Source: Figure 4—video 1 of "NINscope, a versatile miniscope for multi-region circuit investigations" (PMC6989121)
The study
The authors built a light, head-mounted fluorescence microscope with an accelerometer and an LED driver for optogenetics, and test it in unrestrained mice.

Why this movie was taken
It demonstrates imaging one brain region while stimulating another. The mouse (Pcp2-Cre Jdhu x Ai32) expresses the light-activated channel ChR2(H134R) in cerebellar Purkinje cells; motor cortex neurons of the right hemisphere express the calcium indicator GCaMP6f. An implanted blue (470 nm) LED delivers 50 ms pulses to Crus II of the cerebellum on the side opposite the imaging site; a blue bar indicates stimulation. Top: demixed calcium signal from segmented cortical neurons (orange on black, brighter = more signal), not raw fluorescence. Middle: webcam view of the mouse in its home cage. Bottom: three head accelerometer channels (in the paper's figure, red x, green y, blue z); the vertical grey line probably marks the current time. Acquired at 30 Hz, shown at 1x speed. No clock or scale bar; the full miniscope field is about 786 x 502 µm.

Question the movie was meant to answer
Does stimulating Purkinje cells at this site change motor cortex activity or the animal's movement, and if so, how and when?

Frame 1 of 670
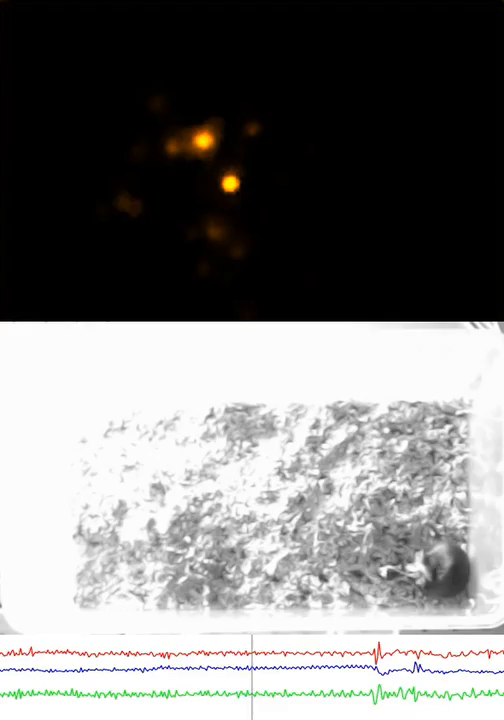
This circuit links the cerebellum to motor cortex through the thalamus. Purkinje cells, the only output of the cerebellar cortex, inhibit the cerebellar nuclei. Those nuclei excite the thalamus on the opposite side, which in turn excites motor cortex, so Crus II can influence the contralateral hemisphere imaged here. A 50 ms light pulse should open ChR2 in Purkinje cells, raise their firing and briefly silence nuclear neurons, withdrawing drive from thalamus and cortex. When the pulse ends, the nuclei may fire in rebound, as reported in other work, so cortex could respond with a dip, a delayed burst or both. Movement might follow, and its sensory feedback could activate cortex as well. GCaMP6f reports spiking through calcium that outlasts the spikes by hundreds of milliseconds, so it cannot resolve these steps finely.

At present the system looks to be at an unstimulated baseline: no stimulation bar is visible, the mouse sits compactly in a cage corner, and its head acceleration only ripples around the time line. Cortical activity is sparse, with two neurons carrying strong calcium signals and several neighbours weak ones, so resting cortex is not silent. The sharp multi-axis head movement farther along the trace probably lies ahead; its cause cannot yet be assigned.

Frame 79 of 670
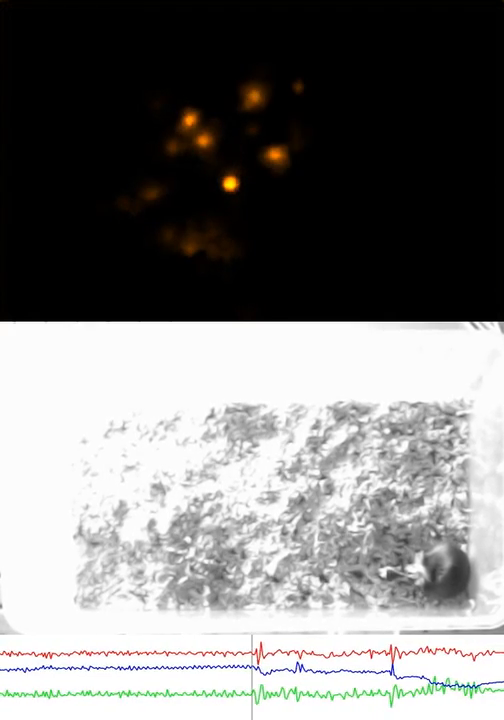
Motor cortex has moved from sparse resting activity to recruiting a group of neurons while the mouse is still holding its head quiet. For about two seconds the ensemble hardly changed: one strong neuron stayed active, while the other dimmed slowly, probably because its firing was tapering off. Two previously quiet sources rose faintly, and over roughly the last 0.5 s several neurons gained strong calcium signals in steps, along with a looser group of weaker ones. Others barely changed, so recruitment is selective rather than a field-wide shift.

Head acceleration carries only its resting ripple through all of this, and the mouse holds its place in the corner; the sharp deflection lies just ahead of the time line. The neurons therefore rose before the head moved, so feedback from that movement cannot explain them. I see no stimulation bar up to this point, which also argues against a cerebellar trigger. Spontaneous cortical activity is the simplest reading. Preparation of a self-made movement would fit too, but only if the coming jerk is the animal's own.

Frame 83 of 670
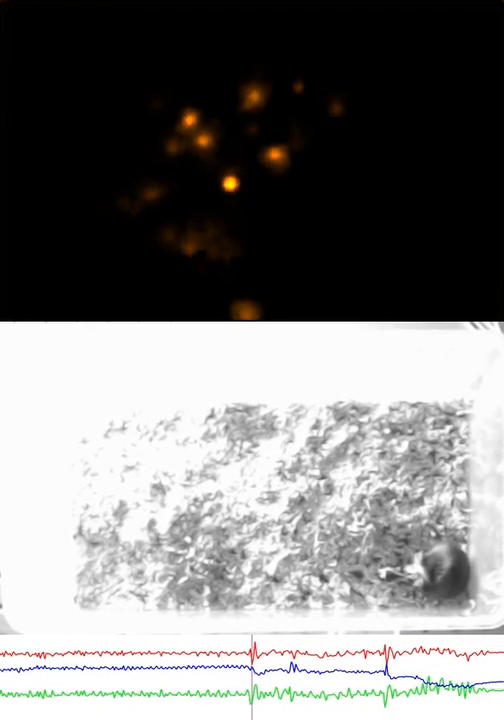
The cerebellar pulse now arrives, and the head movement begins with it. The stimulation bar appears within 0.07 s of the previous view and is gone here. Head acceleration, at its resting ripple until then, breaks into a sharp multi-axis transient as the bar lights, while the mouse's body stays in place. This timing favours a movement evoked by Purkinje firing, though one pulse cannot exclude coincidence or a reaction to the light. In other mice, twitches after Purkinje photoactivation followed the end of the light, when the nuclei rebound, and under anaesthesia muscle activity began before the cortex reached its first response peak, pointing to a brainstem route (PMC3748751). With a 50 ms pulse, one or two frames separate light onset from offset, so this movie cannot tell the two apart.

Motor cortex adds two sources. A weak one is already visible with the bar, probably too early to be a rebound response. A stronger one at the very edge of the field appears within 0.07 s of the bar, fast enough for cerebello-thalamic drive or early feedback. At the edge, image motion during the jerk or stray stimulation light could also produce such a step. The others hold steady; lingering calcium could mask a brief dip. The larger group recruited before the pulse cannot be credited to it.

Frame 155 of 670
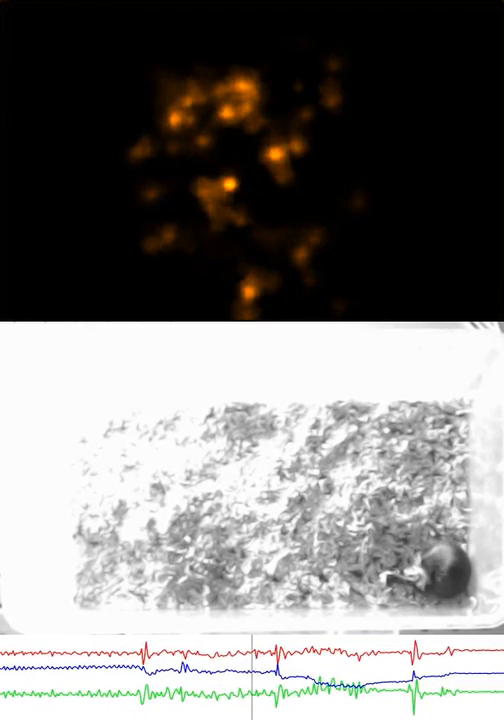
Motor cortex keeps recruiting neurons for more than two seconds after the 50 ms pulse, so the activity far outlasts direct Purkinje drive. By 0.4 s, one already active neuron has brightened strongly and new cells have joined on its side of the field. Another cluster follows about a second after the pulse, then a group beside the persistently active neuron. Meanwhile, an early loose group and a transient cell fade, so the ensemble turns over as well as grows. The first wave fits cerebello-thalamic excitation or movement feedback; the later ones more likely reflect recurrent cortical activity, feedback or spontaneous behaviour.

The mouse stays in its corner, but small head movements continue after the sharp transient, and a shift in one acceleration channel suggests a new head tilt. No stimulation bar is visible during these later waves. Two more sharp transients lie ahead, all spaced roughly 3 s apart, which strengthens the case for pulse-evoked movement if pulses accompany them.

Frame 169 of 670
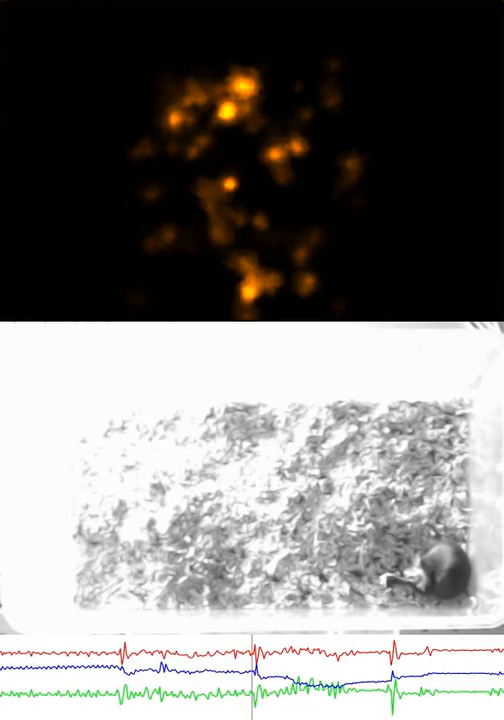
Motor cortex recruits another wave of neurons before the second sharp head movement, so the cortical state is already changing when that movement begins. Within about 0.2 s, two neurons in the upper cluster brighten and a new cell appears beside the lower group. The strong neuron in that group and its neighbours then rise abruptly. Over the following 0.3 s, these signals largely hold while weaker cells join near the centre and at the field's edge. Such staggered onsets point to separate bursts of firing in different neurons, with slow calcium decay making them overlap.

Head acceleration shows only small movements during most of this wave, including a brief jerk near its start, and the mouse stays in its corner. The next sharp transient is just starting at the time line, with no stimulation bar visible yet. This wave therefore probably reflects ongoing spontaneous or movement-related activity. Because recruitment also preceded the first pulse, any evoked response must be separated from a rising background.

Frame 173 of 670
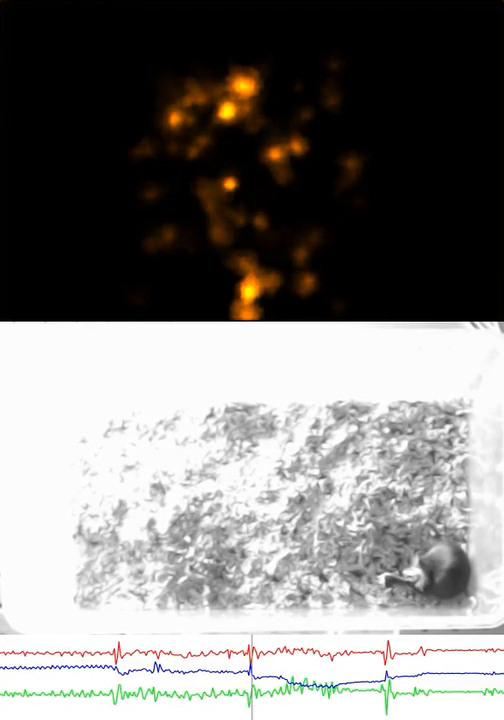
A second Crus II pulse again coincides with a sharp head movement, strengthening the case that Purkinje stimulation evokes it. The stimulation bar appears about 3.0 s after the first pulse. Acceleration leaves its baseline within about two frames of the bar, perhaps slightly before it, and peaks on several axes within roughly one frame, while the mouse keeps its place in the corner. The slight lead lies within the timing error of the display, so the exact latency cannot be read. The speed suggests a short descending route, with Purkinje cells briefly releasing or disrupting brainstem motor circuits through the cerebellar nuclei. A startle to the light remains possible.

In motor cortex, one source at the very edge of the field, beside the persistently strong cell, brightens sharply within 0.07 s of the bar and stays bright. It occupies the same place as the edge source that appeared after the first pulse, so it is probably the same neuron responding twice. The others hold steady, so any fast response is highly selective. At tens of milliseconds this rise could reflect fast cerebello-thalamic drive or early feedback; its edge position also leaves room for image motion during the jerk or stray light.

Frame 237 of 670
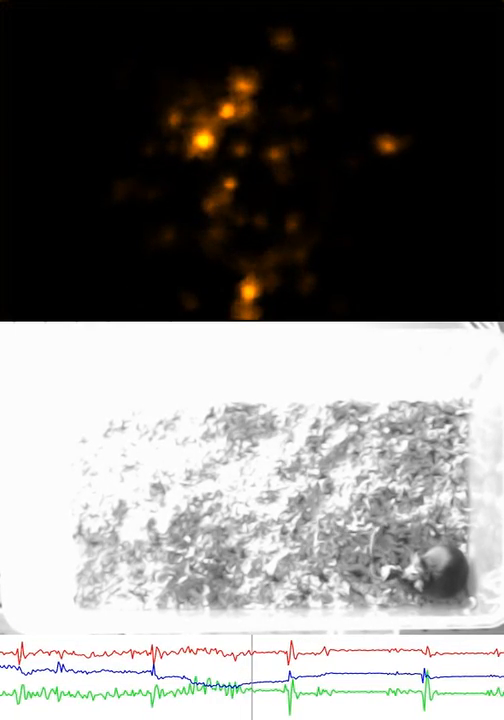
Motor cortex passes activity to different neurons over the two seconds after the second pulse, and the ensemble as a whole thins. A small group comes on together about 0.2–0.3 s after the pulse: a cell at the top of the field, a source above the centre, one in the lower chain, and a previously silent cell at one side. The side cell keeps climbing to a peak near 0.9 s and then fades. A more central neuron flares at about 0.5–0.7 s and declines within a second or so, probably a short burst followed by GCaMP6f decay. From about 0.9 s, and mainly at 1.4–1.7 s, a weak neuron in the upper cluster climbs to become one of the strongest, while many earlier cells dim.

The early group follows the evoked jerk, so it could reflect delayed cerebello-thalamic drive or feedback from the movement. The late climb overlaps a bout of repeated head acceleration and a slow tilt, from roughly 0.7 to 1.9 s after the pulse, so it probably relates to self-generated movement or its feedback. The side cell did not visibly respond this way to the first pulse.

The head is now quiet. The next sharp transients keep the 3 s spacing, a regularity that favours pulse-evoked movement over spontaneous jerks.

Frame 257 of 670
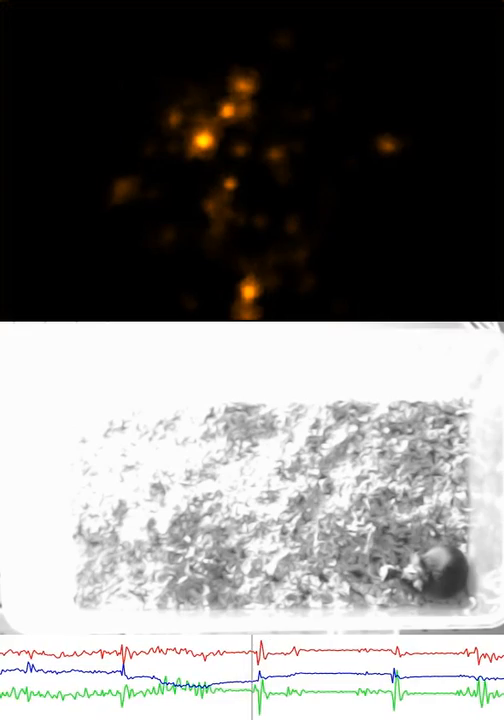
Motor cortex settles as the mouse holds its head still, giving the clearest pre-pulse baseline so far. Over about 0.7 s, the isolated neuron on one side, the topmost cell and the loose lower group dim gradually, as expected when firing has slowed and GCaMP6f calcium is being cleared. The strongest neuron and its upper cluster nearly hold their signal, so they are probably still firing; a decay this slow is hard to explain by indicator kinetics alone, unless the signal extraction smooths it.

Two weak sources go the other way. A dim one near the centre strengthens at about 0.4 s, and another on the flank opposite the isolated neuron does so by 0.6 s. With no stimulation bar visible and acceleration almost flat, these rises probably reflect spontaneous firing, not a response to movement or Purkinje drive.

The third sharp transient lies just ahead, near the expected 3 s mark. With this quieter background, any pulse-locked cortical rise should be easier to recognise.

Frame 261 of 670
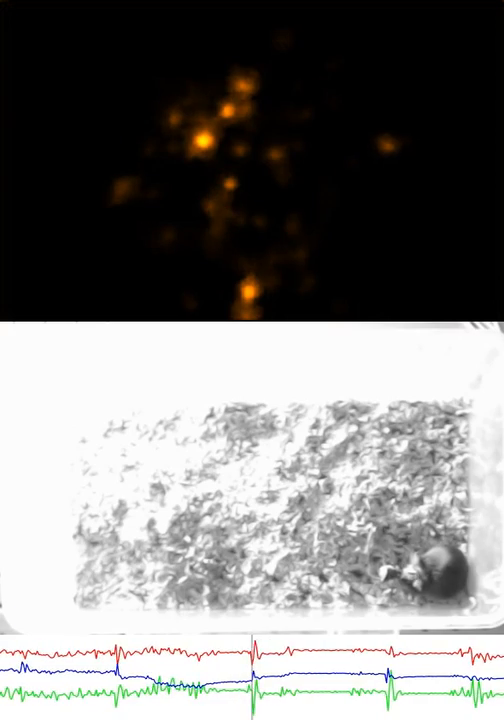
The third Crus II pulse again comes with a sharp head movement, but motor cortex shows no immediate added response. The stimulation bar appears for one frame about 3 s after the second pulse. Head acceleration, nearly flat until then, breaks into a multi-axis transient within about two frames, while the mouse's body stays put. Three pairings from different levels of prior activity make chance unlikely. They favour a Purkinje-evoked movement through the cerebellar nuclei and brainstem, though a startle to the light is still possible.

In cortex, the strongest neurons hold their signal and a few weak ones keep dimming as before, so the decline cannot be credited to the pulse. Only about 70 ms have passed, so thalamic or feedback-driven spiking may not yet register in GCaMP6f, and lingering calcium could hide a brief dip. Still, the absence of a fast rise from this quieter baseline weakens the case that the single-cell rises after the first two pulses were pulse-locked.

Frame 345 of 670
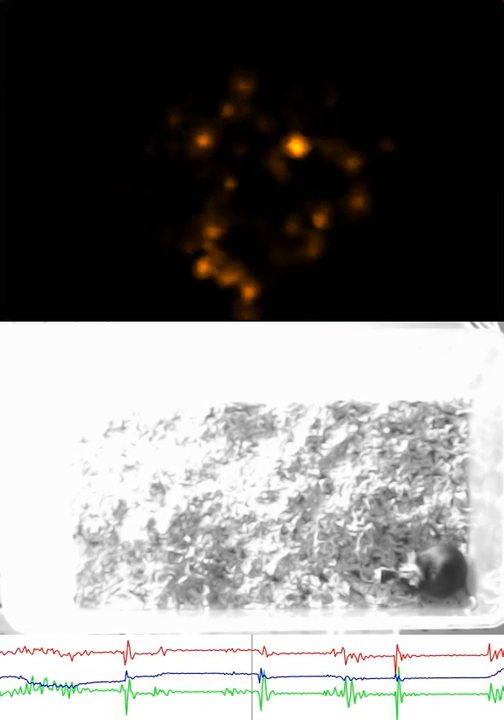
Motor cortex responds in the wake of the third pulse after all, but late. Between about 0.2 and 0.6 s, a nearly silent neuron flares strongly, a loose lower group brightens and several weaker sources appear above and beside them. The flaring cell is the one that flared 0.5–0.7 s after the second pulse, and a source above the centre has now brightened after both, so responses repeat in some cells while others change. The flaring cell then dims over roughly two seconds, probably a short burst followed by slow calcium clearance. New neurons have followed all three pulses at about this delay, which fits loosely timed cerebello-thalamic drive or feedback from the evoked jerk.

A small head movement about 0.8 s after the pulse precedes weaker recruitment beside the persistently active bottom neuron. The ensemble then fades until another, minor head movement from about 2.2 to 2.5 s. Some 0.3–0.5 s after that movement begins, a silent central neuron becomes the brightest, with several flank and lower cells joining. No stimulation bar is visible and the next sharp transient is still about 0.2 s ahead. A wave that follows a self-made movement at the same delay as the pulses suggests that movement itself, with its feedback, recruits these neurons. It also raises the background before a pulse.

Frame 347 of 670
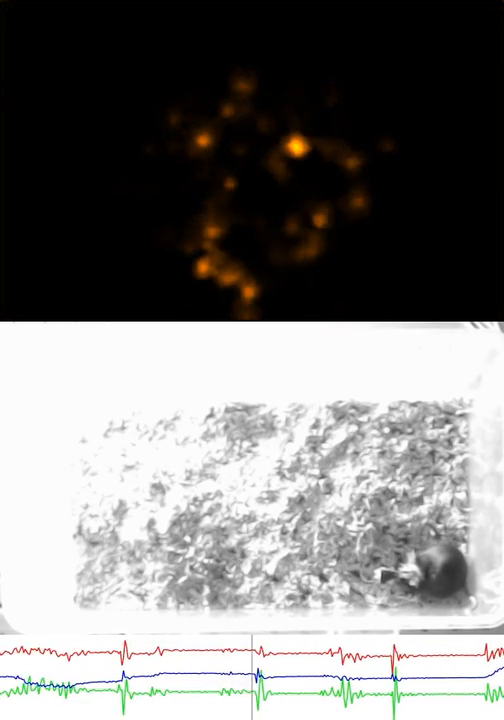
Motor cortex stays in the raised state reached just before the expected fourth pulse. Over about 70 ms the brightest central neuron, the upper cells and the lower cluster hold their calcium signals, so the last wave has reached a plateau rather than still growing. The one hint of change is a diffuse weak source beneath the flank neurons that strengthens slightly, perhaps from a little extra firing. It comes with no stimulation bar and while head acceleration is still nearly flat, so I would not credit it to Purkinje drive or feedback from the coming jerk.

The sharp transient is now only about 0.1 s ahead, close to the 3 s spacing, while the mouse keeps its place in the corner. Cortex will therefore meet this pulse from a high background, where lingering GCaMP6f signal could hide a brief dip; a new rise in a dim neuron would be easier to detect.

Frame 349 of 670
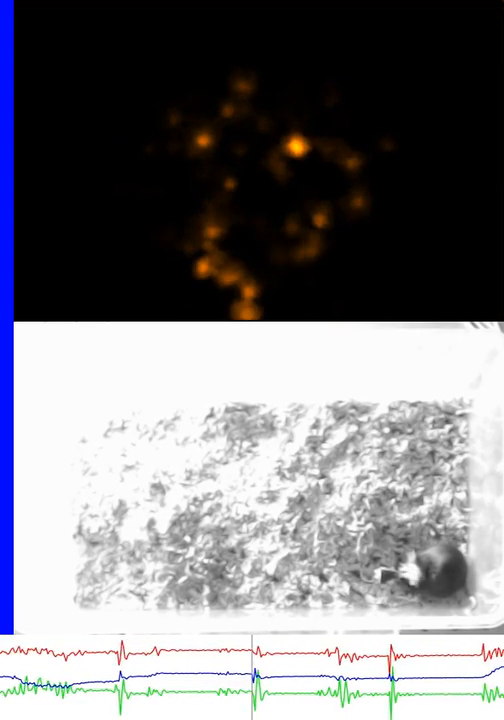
The fourth Crus II pulse arrives on schedule, about 3.0 s after the third, and the sharp head movement is just breaking out at the time line. This fourth pairing again supports a movement evoked by Purkinje firing. The deflection is less than half that after the third pulse on one axis but slightly larger on the other two, so the jerk has changed direction rather than simply weakened. Head posture or ongoing motor state probably shapes which muscles it engages.

In motor cortex, the edge source that stepped up after the first two pulses brightens abruptly in the first frame with the stimulation bar and stays bright. Its neighbours and the central cell hold steady, arguing against stray light across the whole field. The rise precedes the main jerk, so movement feedback is unlikely, and it seems too early for rebound drive through thalamus. Three pulses out of four have now been followed within 0.07 s by this one source, more often than I would expect from chance. Its position at the very edge and its earliness keep local stray light, image motion or a small timing offset as rivals to a real fast response.

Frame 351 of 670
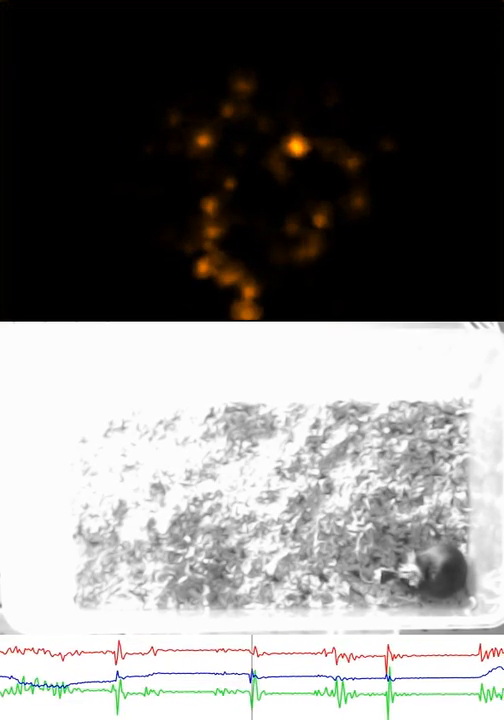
Motor cortex adds one more neuron just as the fourth pulse ends and the head jerks. The cell, only a faint glow while the stimulation bar was on, becomes clearly active within about 70 ms, just above the lower chain of neurons. The strongest cells and the rest of the chain hold their signal, so recruitment is again selective and no dip is visible, though lingering calcium could hide one. This onset, within about 0.1 s of the pulse, fits fast cerebello-thalamic excitation, perhaps from nuclear rebound, better than the earlier edge-source rise did. The jerk's main deflection now lies at the time line, so early feedback or spontaneous firing remains possible. The same cell rose about 0.3 s after the second pulse, more than a second after the first and not after the third, so it has no fixed relation to the stimulus.

The mouse stays in its corner. The headpiece looked brighter during the pulse than now, probably from escaping LED light, so a reaction to light remains a live alternative.

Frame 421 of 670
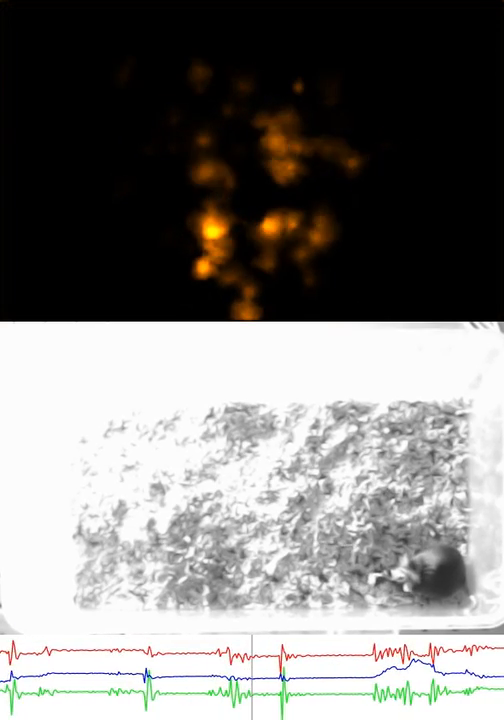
Motor cortex again responds late after the pulse, then recruits a broader ensemble as the mouse moves its head. About 0.3–0.5 s after the fourth pulse, the chain of neurons on one side brightens and a cluster appears above the central neuron. That cluster is not new: a source at its centre also came on 0.2–0.6 s after the second and third pulses, and probably the first. All four pulses have now been followed by recruitment at roughly this delay. That supports a loosely timed response through thalamus or jerk feedback, carried by a changing set of cells with at least one repeated member.

One chain neuron keeps climbing and becomes the brightest by about 1.1 s while the head is still, so it is probably still firing without overt head movement. The central neuron meanwhile dims. Flank cells strengthen near the start of a small movement bout at about 1.6–1.7 s. From about 0.4 s into that bout, several neurons join between the flank and chain, and others at the chain's ends. No stimulation bar is visible, so this wave fits self-generated movement or its feedback, and its delay matches that after the pulses. The next sharp transient is about 0.6 s ahead, so the fifth pulse will probably also meet a high background.

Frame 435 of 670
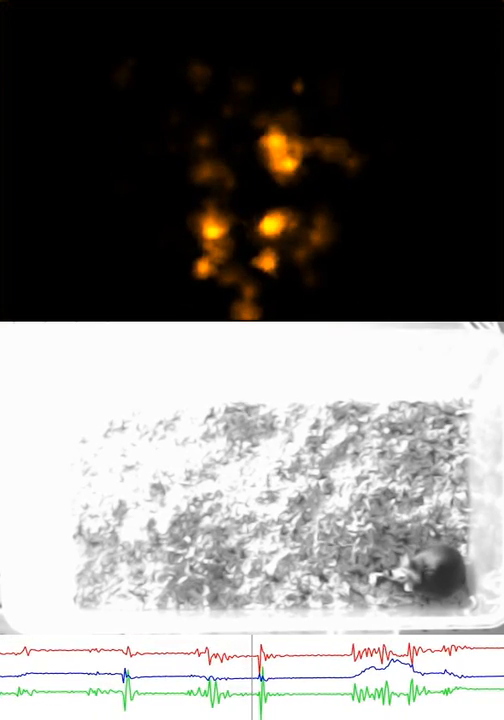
Motor cortex recruits a compact set of neurons while the head is nearly still, so this wave is driven neither by a visible pulse nor by concurrent movement. The neuron just below the central one strengthens first, within about 0.1 s. One cell in the cluster above follows by 0.2 s, then a second cell there and the central neuron itself, and all four are strong by 0.4 s. The brightest chain neuron and the flank cells hold or dim slightly, so the increase is selective. The staggered onsets suggest separate bursts, probably coupled through local recurrent excitation.

The wave begins shortly after the last movement bout, so delayed feedback or post-movement activity could feed it, as could spontaneous firing. Recruitment also preceded pulses one, two and four, but activity was settling before the third, which argues against consistent anticipation of the regular pulses. The fifth sharp transient is about 0.2 s ahead, and any cortical response to it must be separated from this fresh, high background.

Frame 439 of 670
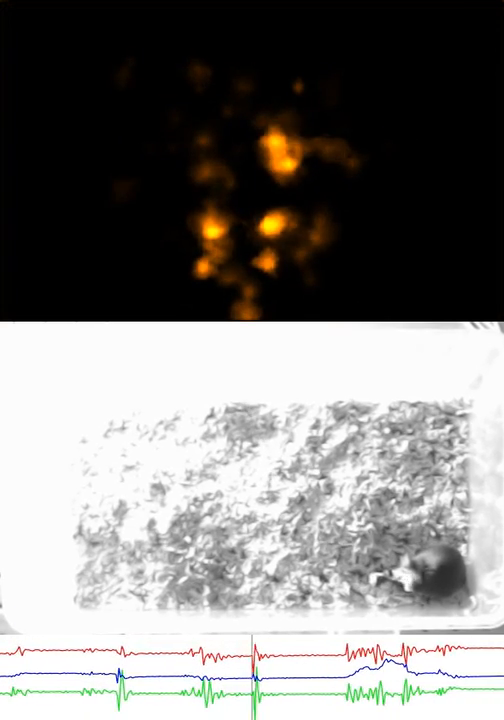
Purkinje cells receive their fifth pulse about 2.9 s after the fourth, and the head jerks again from a nearly still posture while motor cortex barely changes. The jerk breaks out within about 0.07 s of the stimulation bar appearing. It is larger on two axes than after the fourth pulse and smaller on the third, so the evoked movement is reliable in timing but varies in strength and direction, probably with posture or motor state. A lag this short allows either the start of nuclear inhibition or rebound after the 50 ms pulse to launch the movement through brainstem pathways. It also allows a startle to the light.

In cortex, one isolated cell at the side of the field becomes faintly visible with the bar and stays faint. A trace of it was already present just before, so its rise probably began independently of the pulse. The edge source that stepped up at three of the earlier pulses does not do so now. The recently recruited neurons hold steady, which limits any immediate excitation, though lingering calcium could hide a brief thalamic dip. A response at the usual delay near 0.4–0.5 s remains to be tested.

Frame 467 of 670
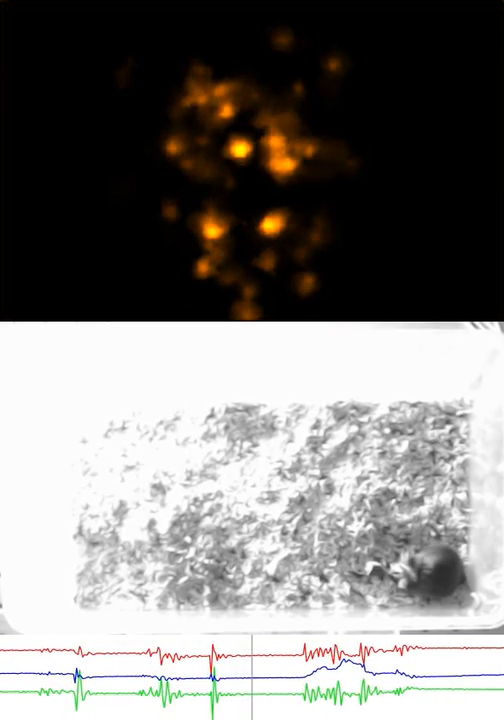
Motor cortex passes the test left by the fifth pulse: a broad set of neurons comes on at the expected delay. At about 0.2–0.3 s after the pulse only faint sources appear above the persistent central cluster, among them the one that has come on after each of the earlier pulses. By 0.4–0.5 s a loose upper group, two cells at the top of the field and one below the flank have all brightened, and two side cells follow by about 0.6 s. All five pulses have now been followed by a burst of recruitment at this delay, and this is the largest. The delay is long for direct cerebello-thalamic drive: in other mice, Crus I Purkinje photoactivation suppressed frontal motor cortex within about 10 ms, and excited neurons changed only after about 40 ms (PMC6693889). Feedback from the jerk or recurrent cortical activity therefore probably contributes.

One neuron beside the central cluster starts weakly with this wave and climbs to become the brightest by 1 s. It probably keeps firing, since calcium from a single early burst should already be falling. The head stays still after the jerk, so ongoing head movement is not driving it. Older active cells mostly hold or dim slightly, so recruitment remains selective.

